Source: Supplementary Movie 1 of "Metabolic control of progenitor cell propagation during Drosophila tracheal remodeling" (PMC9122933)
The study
The authors look at adult progenitor cells (tracheoblasts) that sit in the larval airway system of Drosophila, around the time metamorphosis begins, and test what insulin and Hippo/Yorkie signalling do in them.

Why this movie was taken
It is part of the basic description of these cells in an otherwise normal animal. A living white pupa (0 h after puparium formation at the start) was imaged through the intact cuticle by confocal microscopy. Genotype: UAS-CD8:GFP; Dl-Gal4, P[B123]-RFP-moe. Green is membrane-tethered GFP driven by Dl-Gal4, expressed preferentially in the dorsal trunk (DT), the main airway tube. Red is RFP-moesin, labelling the tracheal progenitors, which at 0 h are at the tracheal metameres Tr4 and Tr5. Other tracheal branches named in the paper include the transverse connectives and dorsal branches. Single panel; one image every 10 min for 5 h (31 frames), with the clock, read as h:min, at upper right. Scale bar 100 µm. The file description does not state which end is anterior.

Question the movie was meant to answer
What do the labelled progenitors do, relative to the dorsal trunk, during the first hours of pupariation?

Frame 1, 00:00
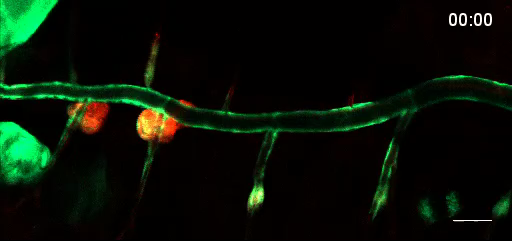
The larval airway is a gas-filled, cuticle-lined tube, the dorsal trunk, built from a single layer of epithelium, with transverse connectives and dorsal branches leaving it at each metamere. Dl-Gal4-driven membrane GFP outlines that epithelium as two walls around a dark lumen. The trunk is continuous and smooth, so the larval airway is still intact at pupariation.

RFP-moesin marks the progenitors, which sit as two compact, rounded clusters where connectives join the trunk at neighbouring metameres, presumably Tr4 and Tr5. Some GFP overlaps them, either from weak driver activity or from branch cells in the same optical path. The next two connectives along the trunk carry no comparable cluster, which suggests that this bare stretch is posterior (Tr6 onward). The small swelling carrying both labels on the first of these is probably that metamere's own tracheoblast group: such cells occur at the spiracular branches from Tr4 to Tr9, but only those of Tr4 and Tr5 proliferate to build the adult abdominal airway [PMC7050688].

From other work, ecdysone-driven metamorphosis removes much of the posterior larval trachea, and progenitors leave their niches, guided by FGF, to crawl along the trunk and build its replacement. This movie asks when and in which direction they move. For now they are largely confined to their niches, although a small RFP-positive patch across the trunk from the second cluster may be an early outgrowth. One frame cannot show movement.

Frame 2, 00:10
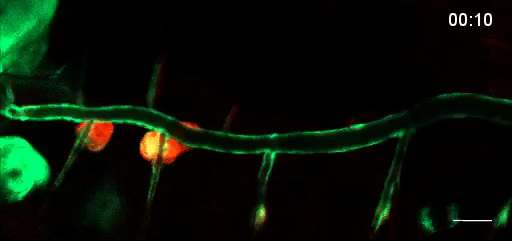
The progenitors are still held in their niches, but the second cluster may be starting to spread. Its edge facing the bare, presumably posterior stretch was rounded and now tapers to a point along the trunk wall, and the small RFP-positive patch across the trunk reaches slightly further the same way. The first cluster stays compact against its connective, so this asymmetry is not shared by both niches. It would fit progenitors beginning to crawl along the trunk epithelium, but a slight change in focal plane could also bring an existing edge into view, so one interval does not establish migration.

The trunk, branches and clusters have all shifted together, by unequal amounts along the trunk. That is carriage by the body, probably prepupal muscle contraction or settling of the animal, so progress must be judged against the connectives. The trunk walls remain continuous around an open lumen, with no sign of larval airway breakdown in view.

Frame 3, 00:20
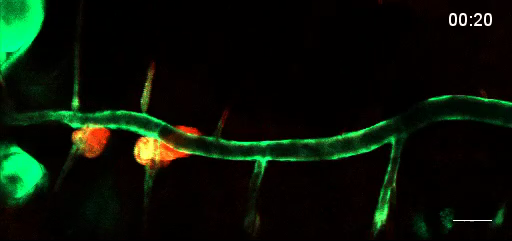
The progenitors of the second niche now appear to be extending along the trunk toward the presumed posterior, which strengthens the earlier hint. RFP-moesin on the far side of the trunk has grown from a small patch into a broader lobe, and faint RFP over the lumen joins it to the main cluster, so the cells probably wrap around the tube as one group. The lobe's tip is roughly 10-20 µm closer to the dorsal branch and connective ahead of it, a gain that carriage by the body alone would not give. That is 1-2 µm/min, a believable crawling speed, although a change in focal depth probably adds to the broadening and makes a speed from one interval uncertain.

The first cluster remains compact at its connective. Nearby, the trunk is now cut through its wall and a dorsal branch has come into focus, so the loss of a clear lumen there reflects depth, not airway collapse. Elsewhere the trunk remains open and continuous.

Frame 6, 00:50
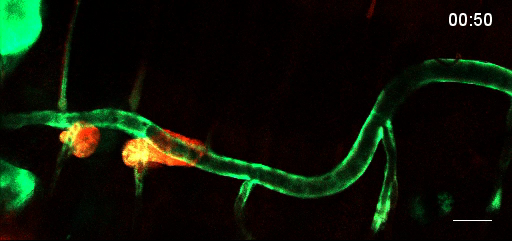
The second niche's progenitors are now convincingly moving out along the trunk toward the presumed posterior. Their leading edge gains roughly 40-50 µm over 30 minutes, about 1.5 µm/min, and reaches the base of the small dorsal branch that lay ahead of it at 00:20. This is close to the pace of the previous interval, so real crawling probably accounts for most of that first advance too.

RFP-moesin lengthens on both flanks of the trunk while the rounded rear stays at the connective, so the group stretches into a tapering sheet rather than leaving as a whole. The cells are probably using the larval epithelium as a track, perhaps toward an FGF source, though neither traction nor signal is visible. The first niche remains rounded, with no outgrowth.

Beyond the progenitors, the trunk bows into a deep S-bend, probably from prepupal body movements. Its walls and lumen persist, so migration precedes visible airway breakdown here.

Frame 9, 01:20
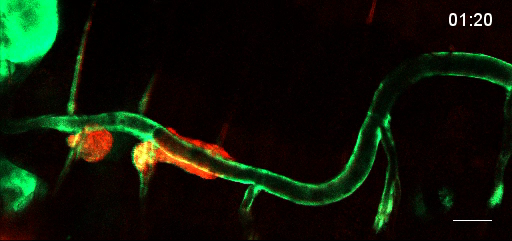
The second niche's progenitors keep advancing along the trunk toward the presumed posterior, but unevenly. Their front gains roughly 50 µm over 30 minutes, nearly 2 µm/min on average, while the gap to the next connective shrinks by a third to a half. Most of that gain comes between 01:00 and 01:10, with little in the ten minutes before; the optical section also shifts toward the tube's surface then, so part of the unevenness may be depth. The gap closes even though the body has shifted these structures together, so the cells are moving over the trunk.

On the flank bearing the small dorsal branch, RFP-moesin has passed the branch base and leads the opposite flank slightly, so the branch does not stop them. The mass left at the connective looks smaller, probably because cells are feeding into the sheet, though focal depth could contribute. The sheet hugs the GFP-outlined wall, consistent with the larval epithelium serving as a track.

The first niche stays rounded with no clear outgrowth, and the trunk ahead remains open and continuous.

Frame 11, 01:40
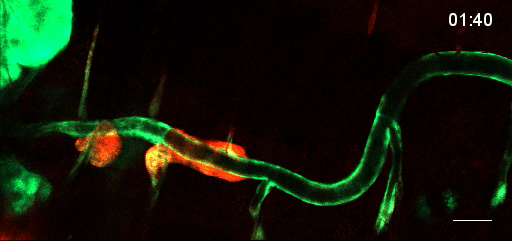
The second niche's progenitors keep moving toward the presumed posterior, but their two flanks have evened out. The flank that lagged at 01:20 gains roughly 25-30 µm on its own connective, a little over 1 µm/min, while the flank bearing the small dorsal branch gains only about 5-10 µm and is now nearly level with it. There, RFP-moesin thickens into a blunt lobe around the branch base. The branch probably slows the cells or gathers them as they pass around it, though a deeper optical section could also broaden the lobe.

The first niche may now be starting to spread. A dim RFP-moesin cap, at the near trunk wall at 01:20, grows across the trunk almost to the opposite wall, which suggests progenitors climbing onto the tube. But the trunk there is cut closer to its wall and the dorsal branch base is fading, so a focal shift remains possible, and no advance along the trunk is visible yet.

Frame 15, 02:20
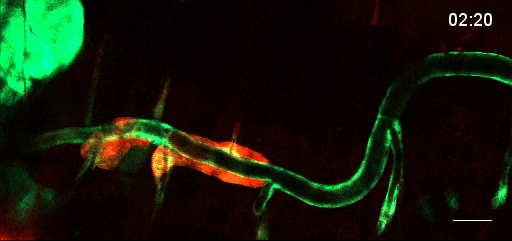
The first niche's progenitors have now joined the migration, roughly an hour and a half after the second niche's. The dim cap seen at 01:40 spreads across the trunk and then along its far wall, while the rounded mass feeds a tapering tongue along the near wall almost to the second niche's connective. Their edge gains roughly 40-60 µm relative to their own niche, toward the presumed posterior. The focus also drifts here, so the distance is approximate, but progressive lengthening on both flanks makes focus alone an unlikely cause. The shared direction suggests a common cue along the trunk, with the niches responding at different times.

The second niche's sheet gains another 40 µm or so, about 1 µm/min, and nears the next connective's base. The flank opposite the dorsal branch led first, then the branch-side flank caught up, so the branch at most delayed the cells briefly. The trunk ahead stays continuous and open, still without visible airway breakdown.

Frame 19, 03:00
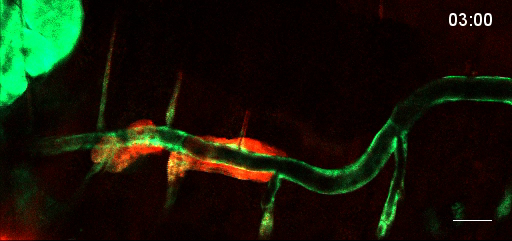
The second niche's progenitors are now reaching the next connective, and their two flanks respond differently. The flank on the connective side meets its base within about 10 minutes and then stays there as a blunt end. The dorsal-branch flank, with no connective in its path, continues as a tapering sheet to and slightly past that level. It gains about 25-35 µm over 40 minutes, slower than before. The gain is similar whether judged from the dorsal branch or from the connective, so the relaxing S-bend does not create it. The junction is probably a physical obstacle or a stopping place, although cells could be passing it outside this optical plane.

The rounded mass at the second niche narrows and dims as the sheet persists, consistent with cells leaving to supply it. The first niche's progenitors advance little: their far-wall cap gains perhaps 20 µm, while the near-wall tongue still stops just short of the second connective. The groups therefore have not visibly merged there, and the trunk remains open.

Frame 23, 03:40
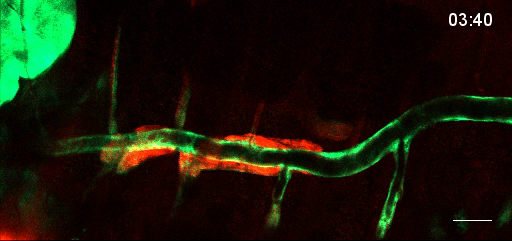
The second niche's progenitors get past the next connective on both flanks, so my suggestion at 03:00 that this junction might be a stopping place now looks wrong. On the connective side, most RFP-moesin remains banked in a blunt mass against its base. From 03:10, though, a thin RFP strip appears beyond the base and lengthens along the trunk wall to roughly 50-70 µm. Cells probably squeeze around the branch outside this optical plane, or wrap over from the opposite flank.

That opposite flank leads again, gaining about 75 µm relative to both the dorsal branch and the connective. All of it comes by 03:30, at roughly 2.5 µm/min, the fastest sustained advance so far, and the front then holds still for one interval. The straightening S-bend cannot explain it, because the two landmarks keep their spacing along the trunk. The sheet stays tapered and hugs the epithelium; lengthwise dark streaks could be gaps between elongating cells. A faint lobed structure that drifts past on the dorsal side stays separate from the trunk and is probably other tissue, not an outgrowth.

The first niche's near-wall tongue almost touches the second connective, without clear merging. The trunk wall and lumen remain intact ahead.

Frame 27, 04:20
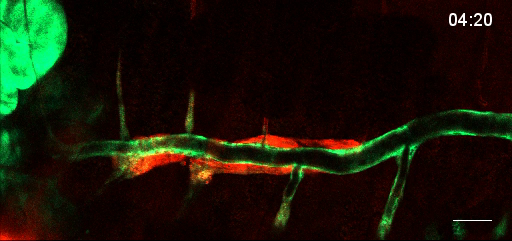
The leading edge on the dorsal-branch flank keeps crawling toward the presumed posterior. It gains roughly 65 µm relative to both the dorsal branch and the connective already passed, about 1.6 µm/min. It barely advances between 04:00 and 04:10, then gains another 15-20 µm and comes up against the base of the faint dorsal branch ahead. RFP-moesin thins into a long, low sheet with a narrow waist while its rear stays near the first dorsal branch, so the group is stretching rather than shifting as a block.

On the connective side, most cells remain banked against the branch. The strip beyond it brightens and reaches roughly 80 µm at 03:50, then dims by 04:10 and only partly returns. A focal shift could hide it, and cells leaving that wall would look much the same.

The first niche's near-wall tongue thickens into a blunt end just short of the second connective, probably cells gathering at an obstacle. At that connective, doubly labelled material becomes knobbly, perhaps left-behind progenitors or remodelling branch cells. The larval trunk remains continuous and open.

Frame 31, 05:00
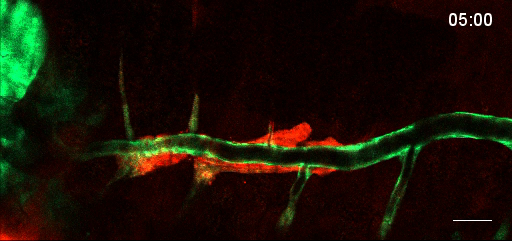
The leading progenitors on the dorsal-branch flank lose their hold on the trunk. Between 04:20 and 04:30 their flat tip recoils roughly 80-100 µm toward the dorsal branch and rounds into a club, which then lifts off the epithelium and shortens more slowly. A thin RFP-moesin trace stays on the wall near the former front at 04:30-04:40; it could be membrane left behind or label belonging to the branch there. This suggests a stretched, cohesive sheet under tension whose front adhesion failed, perhaps jolted by body movement. Focal drift alone would not explain the club bending away from the wall.

Migration has not ended. From 04:40 a second, pointed RFP-moesin lobe emerges low against the trunk beneath and beyond the club. It gains roughly 40 µm by 05:00, about 2 µm/min, still some 60 µm short of the 04:20 front. On the opposite flank, RFP reappears beyond the connective base as a thick lobe at 04:30 and reaches about 70-110 µm past it, so the dimming before 04:20 was probably focal and cells do pass this junction.

The first niche's tongue still stops at the second connective, and the larval trunk remains intact after five hours of mainly presumed-posterior migration.

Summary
The larval dorsal trunk is a tube of epithelium, and the progenitors sit on it in niches at the connectives. At 00:00, RFP-moesin marks two compact clusters, presumably Tr4 and Tr5. The second niche's cells begin spreading along the trunk by about 00:20 and clearly by 00:50, stretching into tapering sheets on both flanks while their rear stays at the connective. Progenitors of the first niche climb onto the trunk around 01:40 and extend the same way by 02:20.

The second group reaches the next connective between 02:30 and 03:00 and is beyond it by 03:40. Its front usually gains 1-2 µm/min, but unevenly, with little at 00:50-01:00 and about 2.5 µm/min at 03:00-03:30. Between 04:20 and 04:30 the leading tip on the dorsal-branch flank recoils 80-100 µm, and it then lifts off the wall. From 04:40 other cells advance along the trunk beneath and beyond it, while the first group ends just short of the second connective.

The GFP-outlined trunk stays continuous and open throughout, so migration starts before visible airway breakdown; in other work the abdominal trunk stays visible until about 30 h after pupariation [PMC10549192]. The cells probably use the old epithelium as a track toward an attractant, known from other work to be FGF. In the paper's companion movie with a dominant-negative FGF receptor, the clusters stay at their connectives for five hours.

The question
The progenitors leave their niches and move along the dorsal trunk as cohesive groups, all in one direction, toward the stretch without clusters. The movie shows this clearly at the group level. Compare the compact clusters at 00:00 with the second niche's sheet at 00:50 and 01:40, its passage beyond the next connective at 03:40, and both spread groups at 05:00. Using the connectives and dorsal branches as landmarks excludes simple carriage by the body. The front gets roughly 330 µm further from its own niche by 04:20, and after the recoil ends roughly 250-300 µm further than it began.

That this direction is posterior is inferred from the bare metameres, and agrees with the posterior migration described elsewhere [PMC12148326]. Single-cell paths, cell division and the guiding signal are not resolved.

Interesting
1. The second niche starts more than an hour before the first. This could reflect distance from a cue or different competence to respond. The order is firm, because two other normally migrating pupae in the paper's movies show it too; the delay is less certain, because focus drifts. Imaging volumes in several pupae with an FGF-pathway reporter, then altering FGF locally, would test this.

2. The leading tip recoils abruptly after 04:20 and rounds into a club. This could mean the sheet is under tension and held by adhesion at its front. The retraction is clear; its cause is uncertain. The two other normally migrating pupae show no comparable recoil at this stage, so it may be an accident, such as body movement tearing the front loose, rather than a regular step. Laser cuts behind the front and integrin knockdown in progenitors would test tension and adhesion.

3. Cells bank up at branch bases, and the lead switches between flanks. Branches may delay cells physically or offer local cues. I am moderately sure of the gathering and unsure of the mechanism. Volumetric single-cell tracking, with branches ablated or their epithelium genetically altered, would help separate these explanations.

